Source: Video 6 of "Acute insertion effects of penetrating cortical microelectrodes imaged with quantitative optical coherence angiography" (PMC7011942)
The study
The authors push silicon microelectrodes stepwise into the motor cortex of anaesthetised wild-type (C57BL/6J) mice, beneath a glass window, and image tissue and blood flow with label-free optical coherence tomography.

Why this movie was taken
It is one example animal with a 4-shank electrode (shanks 50 µm wide, 100 µm spacing), inserted at about 14 to 17 degrees to the surface from the window's open posterior side. Columns: reflectance (left), angiogram (middle, bright where blood cells move), flow-velocity map (right, colour codes speed, calibrated for 0 to 0.8 mm/s; blue is presumably slow, yellow fast). Rows: depths 0-100, 100-300 and 300-500 µm below the window. The four frames are presumably baseline and insertion steps 1 to 3, about 250 µm advance and 30 min imaging per step. Each panel is probably about 1 × 2 mm. No clock or scale bar is seen. Electrode shadows and window debris can hide signal.

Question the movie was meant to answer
Do vessel appearance and capillary flow change as the electrode is inserted, and if so where and at which depths?

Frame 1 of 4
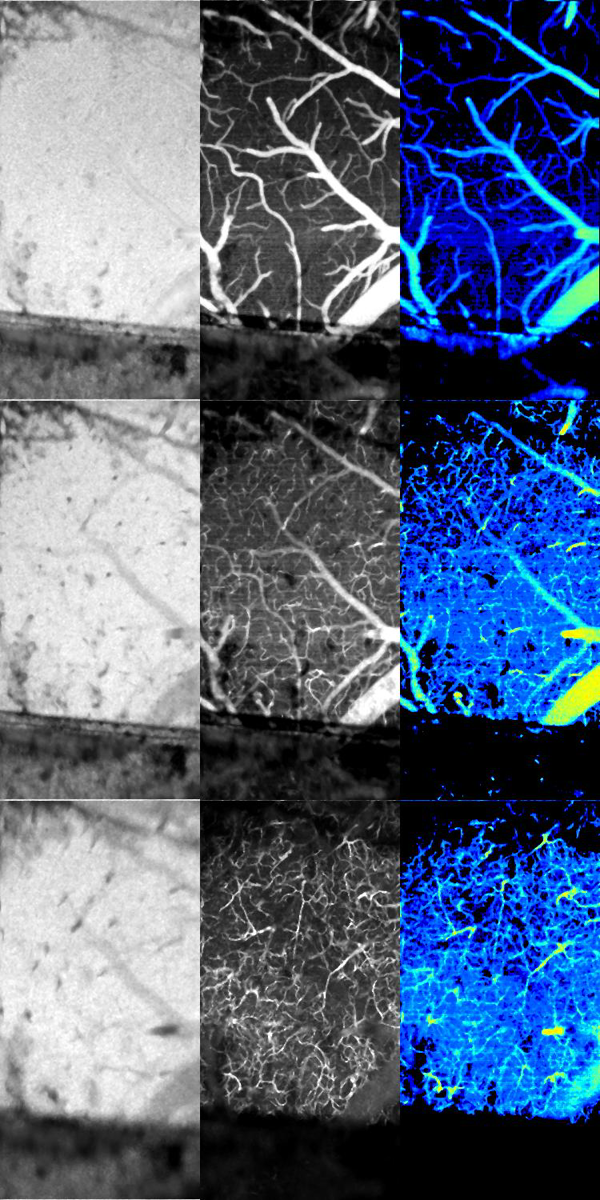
The motor cortex is at baseline: no shank is visible in the tissue, and blood is moving at all three depths. Near the surface, pial vessels branch over the cortex. Several join at a stout, fast junction at one lateral border, while a separate wide, fast trunk crosses the tissue beside the open posterior edge. This tree probably includes draining veins, but the frame alone cannot separate veins from arteries. Normally, pial arteries feed penetrating arterioles, capillaries exchange oxygen and nutrients with neurons and glia, and ascending venules return blood to the surface.

That capillary bed appears as fine segments at 100-300 µm and a dense, looping mesh at 300-500 µm, mostly at low speeds. A few short, fast segments within it are probably penetrating vessels. The broad trunks at mid-depth largely repeat the pial pattern, so they are partly projected from above, and the even slow signal between capillaries should not be read as flow everywhere. Flow is already patchy toward the anterior end, in small mid-depth gaps, and in a deep patch at the posterior corner beneath surface debris; these cannot be blamed on insertion.

The advancing shanks will displace and compress tissue and may cut or stretch vessels. The test is whether capillaries then lose moving blood, slow down or reroute it, and how far from the shanks.

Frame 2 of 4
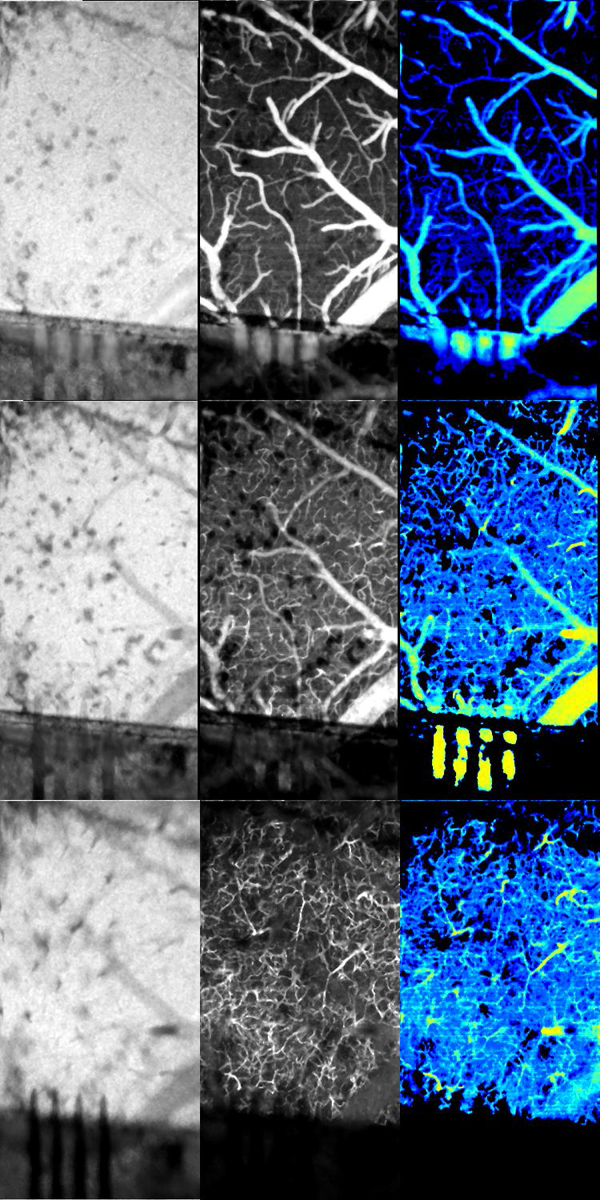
The four shanks have just entered the cortex under the posterior window edge: their tips show as short dark stripes, about 0.1 mm long, at 300-500 µm. Four small notches of missing flow line up with them at the tissue edge, where the shanks may be squeezing capillaries or simply hiding them. The larger circulation tolerates this first step. Pial vessels keep their course, with similar or slightly higher speed readings, and the wide trunk near the entry still carries fast flow, so no large surface vessel has visibly been cut or blocked.

Away from the tips, the deep capillary mesh is largely preserved. At 100-300 µm, non-flowing gaps have grown and multiplied, some near the shanks but others well anterior. Compression or capillary stalling, when blood cells lodge in a narrow lumen, could contribute. However, about nine-tenths of the area of the larger gaps, including the new ones near the shanks, lies at or beside dark spots in the surface reflectance, many of them new, so shadowing probably hides much of this flow.

The seemingly faster band at the tissue edge near the shanks could be locally redirected blood, but is more likely tissue or electrode motion; the fast blocks outside the cortex are the shanks themselves, not blood.

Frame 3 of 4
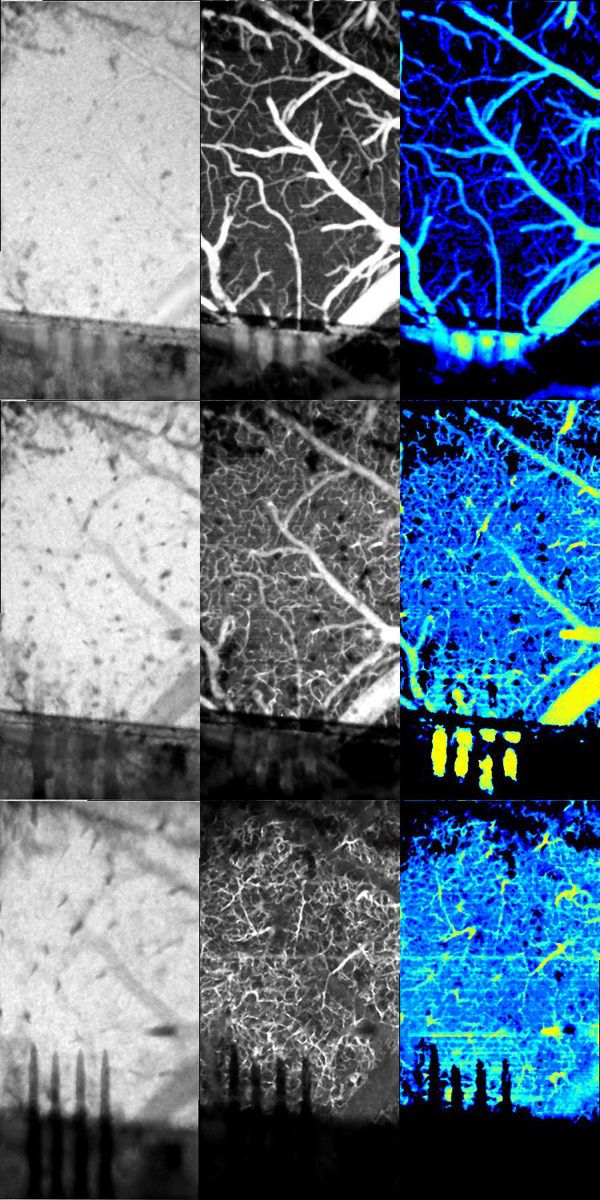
The shanks have pushed roughly another 200 µm into the deep cortex, and the capillary bed tolerates it: newly lost flow is confined mainly to the four shank tracks. The small gap beside one outer shank was already there at baseline, under surface debris, so it is not new damage. Each shank displaces tissue but also blocks light, so the stripes cannot show whether capillaries beneath were cut, squeezed shut or merely hidden. Capillary loops still carry moving blood in the narrow strips between shanks, probably because the mesh offers alternative routes. Deep branching vessels ahead of the tips keep their positions, so the tissue is not visibly dragged forward. Pial vessels keep their course and, toward the shanks, nearly the same speed. Far anterior ones read somewhat broader and faster, with more fine branches; this could be slow dilation or simply a clearer view and stronger signal there.

Most mid-depth gaps from the previous step have filled in as the dark surface spots cleared. This favours shadowing over lasting stalls, though some capillaries may have reperfused. The deep bed also reads faster, but crosswise streaks and diffuse signal between vessels point largely to motion, so I would not call it increased perfusion.

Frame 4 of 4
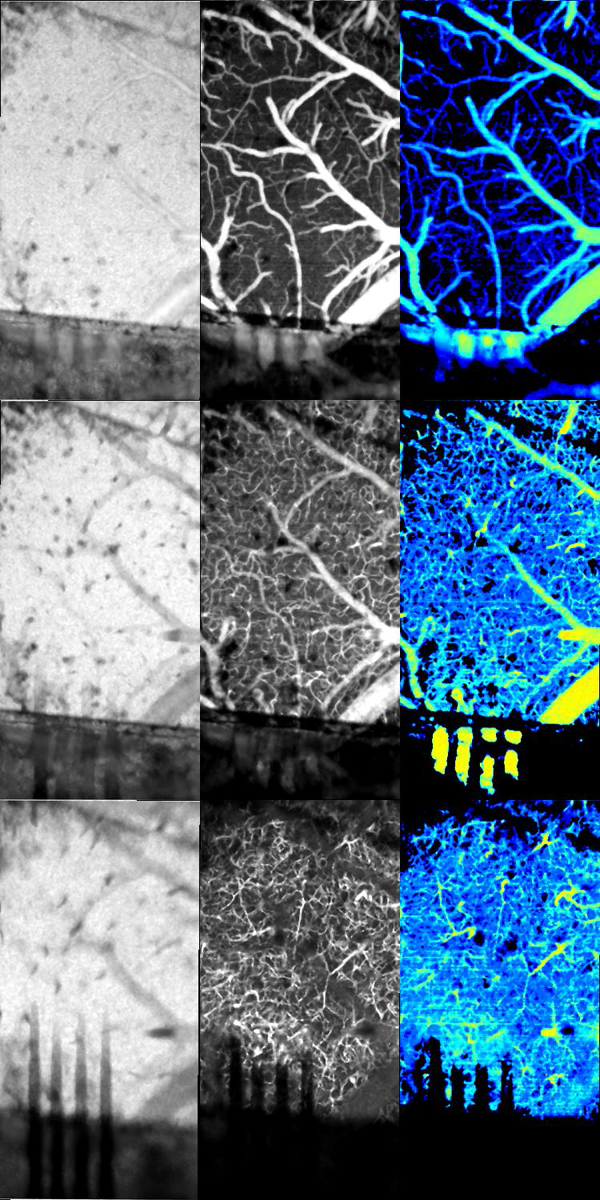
The shanks have advanced again, and the cortical circulation still shows no widespread failure. In deep reflectance their tips reach farther anterior, but the stripes of missing flow hardly lengthen; they widen instead. The shank shadows broaden too, as expected if thicker parts of each shank have slid into place. The leading ends have probably angled beneath much of this layer, leaving capillaries above them perfused. Moving blood persists in the strips between shanks, although the strip beside one outermost shank is now clearly narrower, through added compression or added shadow. The brighter mesh around the tips could reflect local rerouting, residual motion or scattering from the silicon.

At mid-depth, capillary loops look sharper as the crosswise streaks fade, supporting motion as a cause of the earlier apparent speeding. A few new gaps appear, at the main pial vessel's fork, farther anterior and near the shanks. Nearly all lie under dark surface spots, and the fork gap recurs deeper, so shadow is the likelier cause even near the shanks.

Pial vessels keep their course, and none visibly narrows or slows. The far anterior ones again read slightly faster, which does not suggest obstruction. Any acute disturbance therefore appears mostly local, though vessels hidden by the shanks cannot be assessed.

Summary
The motor cortex is fed and drained through pial vessels, linked by penetrating vessels to a looping capillary mesh whose many connections offer alternative routes for blood. At baseline (frame 1, presumably 0 min), blood moves at all three depths, with some patchy areas already present. After the first insertion step (frame 2, about 30 min if each step took 30), shank tips reach the posterior edge of the deep cortex and leave small notches in the flow there. Mid-depth gaps multiply, but most lie under dark surface spots. By step 2 (frame 3, about 60 min), four shank-shaped strips lack deep flow, capillaries between them still carry blood, and most mid-depth gaps have filled. The deep bed appears faster, largely from tissue motion. By step 3 (frame 4, about 90 min), the tips reach farther, but the no-flow strips widen rather than lengthen, and a few mid-depth gaps appear. Pial vessels keep their course throughout. Their speed readings drift up by roughly a tenth, most in the far anterior vessels, which also look broader.

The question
This movie answers the question partly. Between steps, the cortex shows no pial vessel narrowing, slowing or closing, and no widespread or progressive capillary failure. The clearest new loss is at 300-500 µm along the shank tracks (frames 3 and 4, with small notches from frame 2), but shadow cannot be separated from cut or compressed vessels there. At 100-300 µm, the gapped area grows from about 7% to 10% in frame 2, then falls to about 4% in frames 3 and 4, below baseline. Nine-tenths or more of the larger gaps in those frames match surface spots, including those near the shanks, so little is left that needs compression or stalling to explain it. Speed changes are unreliable: motion streaks accompany them, and a companion recording with no shank in view drifts upward even more at mid-depth and in the deep layer. A single inserted animal cannot show that insertion caused the smaller changes.

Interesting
First, a short fast vessel at 300-500 µm, about two shank spacings beside the outermost shank, lines up with a fast mid-depth segment and a pial junction. It is probably one large oblique penetrating vessel, and it stays fast in every frame. I am moderately sure. Depth-resolved tracing and Doppler flow direction would show whether it is an arteriole or a venule.

Second, capillaries persist between neighbouring shanks, although one outer strip narrows in frame 4. This could reflect collateral loops, but moving blood does not prove normal oxygen delivery. I am fairly sure of the flow and unsure of its adequacy. Two-photon red-cell tracking with oxygen imaging would test it.

Third, the deep mesh is brighter around the tips in frame 4, while the neighbouring bed at the same distance from the edge is not. Blood squeezed from the tracks may be rerouted there, or local capillaries may have dilated, but motion and silicon scattering are strong alternatives. My confidence is low. Red-cell flux before and after each step, repeated after the tissue settles and after withdrawal, would help separate these.

